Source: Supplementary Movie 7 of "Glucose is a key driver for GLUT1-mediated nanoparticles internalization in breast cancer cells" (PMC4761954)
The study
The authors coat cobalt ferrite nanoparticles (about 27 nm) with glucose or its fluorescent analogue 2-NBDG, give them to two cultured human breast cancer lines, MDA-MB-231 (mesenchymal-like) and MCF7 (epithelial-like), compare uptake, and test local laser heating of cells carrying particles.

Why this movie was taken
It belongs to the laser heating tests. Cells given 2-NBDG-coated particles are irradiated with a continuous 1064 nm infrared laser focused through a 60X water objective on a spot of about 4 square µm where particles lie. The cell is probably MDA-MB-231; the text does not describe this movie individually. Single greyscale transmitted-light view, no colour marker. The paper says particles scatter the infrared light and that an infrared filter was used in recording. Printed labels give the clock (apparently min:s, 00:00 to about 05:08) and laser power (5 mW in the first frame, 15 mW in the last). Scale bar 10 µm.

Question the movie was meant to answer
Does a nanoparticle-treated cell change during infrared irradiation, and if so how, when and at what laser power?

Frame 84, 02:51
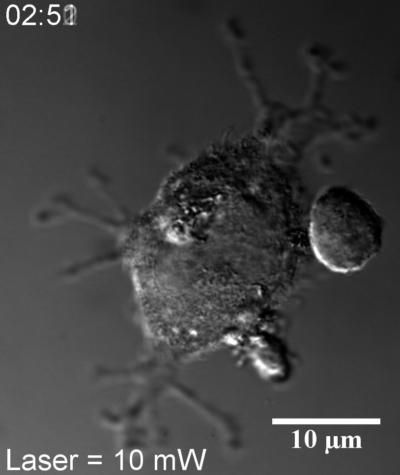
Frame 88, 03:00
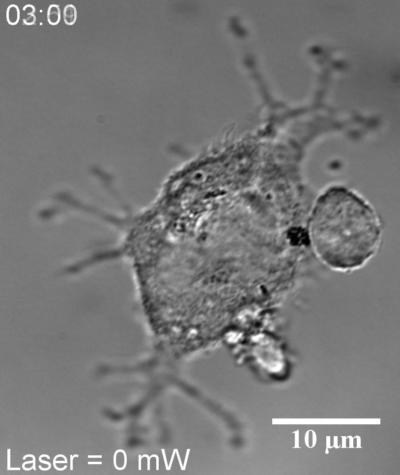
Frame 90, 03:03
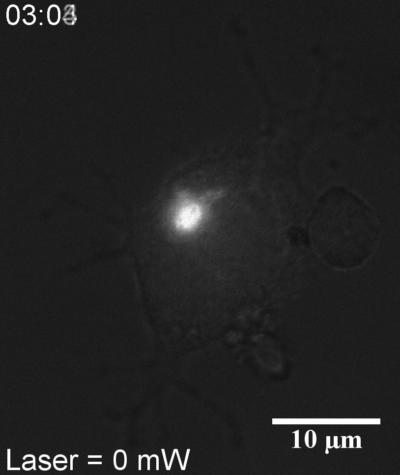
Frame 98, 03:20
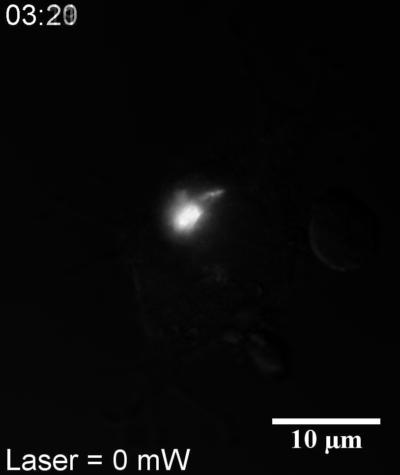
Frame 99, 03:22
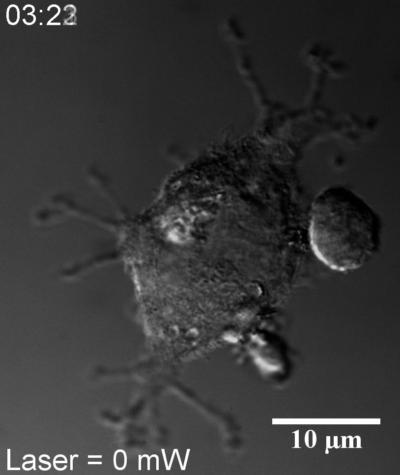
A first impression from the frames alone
Sensitisation: the patch shows no cavity at 10 mW at 02:51 but opens one at 10 mW about a minute later. Seen: when glare clears at 02:51 with the label at 10 mW, the patch has coarse granules but no obvious cavity. After rest and a few seconds at 5 mW, an irregular dark gap opens at labelled 10 mW (03:45-03:47) and enlarges at 15 mW. Same place, same label, different result. Inference: the response depends on history. Heat-altered material may absorb more, hold gas nuclei in crevices or confine heat, or particles may regroup during rest. A fixed power threshold would then be a poor description of this cell.

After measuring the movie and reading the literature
Apparent heat sensitisation rests on an unfair comparison
In one cell, a small dark gap opened when the laser label stepped to 10 mW about a minute after a 10 mW view without an obvious gap, but the earlier view was not a steady heated state and the real beam power is unknown, so it does not show that the cell became more heat-sensitive.

The deciding tests cannot be run: beam power at 02:51 is not visible in the pixels, and no opened movie was found to repeat a 10 mW step on a pre-heated spot (0 of 5). The claim rests on one cell, with one view against one event.

What is seen is real. At 02:51, labelled 10 mW, the particle patch is granular without an obvious gap; at the second 10 mW stage an irregular gap is clear by 03:47 and enlarges at 15 mW. The gap measure cannot by itself certify absence at 84-85, where ordinary dark granules score 41-51 px. The second event is crisp: still under 5 mW (5 of 5 pairs), changing in 3 of 3 pairs once the label reads 10 mW, with surrounding structures moving outward in 5 of 5 pairs.

The earlier view is not a comparable steady state. Between its two clear frames the patch changes as strongly as during gap opening (ratio 3.6) but moves inward, -0.42 px, with unchanged sharpness. The glare had fallen about threefold just before, and the label begins turning to 0 mW in the following frame. The simplest inference is that heating had already dropped, at about 50%.

Evidence against that reading is substantial. It is a single pair, weaker for one assumed centre. Inward motion also appears under a constant 15 mW label, beside an existing bubble and during stage moves, while two bubble closures show none. Frame 83 could be dimmed by the filter, and early 10 mW frames have equally low glare. Different focus, hence different coupling of beam to particles, is a strong rival at about 30%.

Either way sensitisation is not demonstrated. Under an unchanged 15 mW label the same patch goes none, bubble, none, bubble, none, the last loss without stage movement. Printed power does not predict the outcome in this recording, in either direction. The patch was rearranged over time, so a lasting change in response remains possible, at about 10%.

The nearest opened paper, on MoS2 suspensions, shows that an aggregate left in the focus promotes the next bubble; nanopillar work shows critical power varying with absorber spacing and dissolved air. The source paper reports bubbles without thresholds or repeat exposures, and Figure 7 does not show Movie 7; Supplementary Fig. 8 was unavailable.

Verdict: appearance confirmed; history dependence not supported; most likely a confound of beam state or coupling.

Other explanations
A. Beam on at 10 mW but coupled differently (focus or rearranged particles), about 30%. For: focus measures differ between the two views (neighbour 0.0645 at frame 84, 0.0550 at 108; lower blob 0.0650 and 0.0448), and optics were switched in between. Against: stage position within 0.7 px.

B. True sensitisation by earlier heating, about 10%. For: the patch was permanently rearranged (state correlation with frame 108: 0.52 at frame 58, 0.87 at 84); the 10 mW response is crisp; a lasting history effect is physically plausible. Against: n is 1 versus 1 and frame 84-85 was not steady. Under an unchanged 15 mW label the patch shows none (27-29), bubble (30-36), none (39-48), bubble (51-53), none (54-58); the last loss occurs with stage shift within 0.3 px of frame 53. The label does not predict the outcome. Gap size is not evidence either way: later gaps are smaller than the first bubbles but shape and focus differ.

C. Chance nucleation or delay at constant power, or a mislabelled second step, about 10%. For: the first bubble appears only at frame 30, several seconds after the 15 mW label. Against: the second response starts with the 5-to-10 mW label step.

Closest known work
Nearest opened: PMC7519087 (passages). Femtosecond pulses on MoS2 particles in liquid; an aggregate left in the focus immediately forms the next bubble, and later bubbles need less waiting. Same: history at the focus helps bubbles. Different: pulsed light, free particles, no cell, waiting time rather than power. What would be new here is lowered opening power inside a cell, and that is not shown.
PMC4685194 (opened, passages): critical laser power for microbubbles on nanopillars depends on spacing and dissolved air (10-11 mW air-equilibrated, 13-17.5 mW degassed). Same: threshold is not a fixed number. Different: fabricated arrays, no pre-heating comparison in the passages read.
PMC9145415 (abstract only): larger area of gathered absorbing particles gives larger bubbles.
PMC4761954 (source, opened): bubbles, no history. Ten searches found no case in a cell; limited search.

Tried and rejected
Ring-centre tracking for beam-to-cell alignment: cell registration under glare was unreliable by tens of px, so alignment was judged only from clear frames. Difference-map correlation (84-85 versus 108-111: patch -0.71, but neighbour cell -0.68) was dropped as drift-sensitive. Glare as a power meter: scaling and saturation vary, so it is only supporting. Inward flow as a proof of lower power: rejected after checking all clear pairs, since it also occurs with bubbles, stage moves and a constant 15 mW label. A fixed-box mean missed the gap and was replaced by connected dark area.

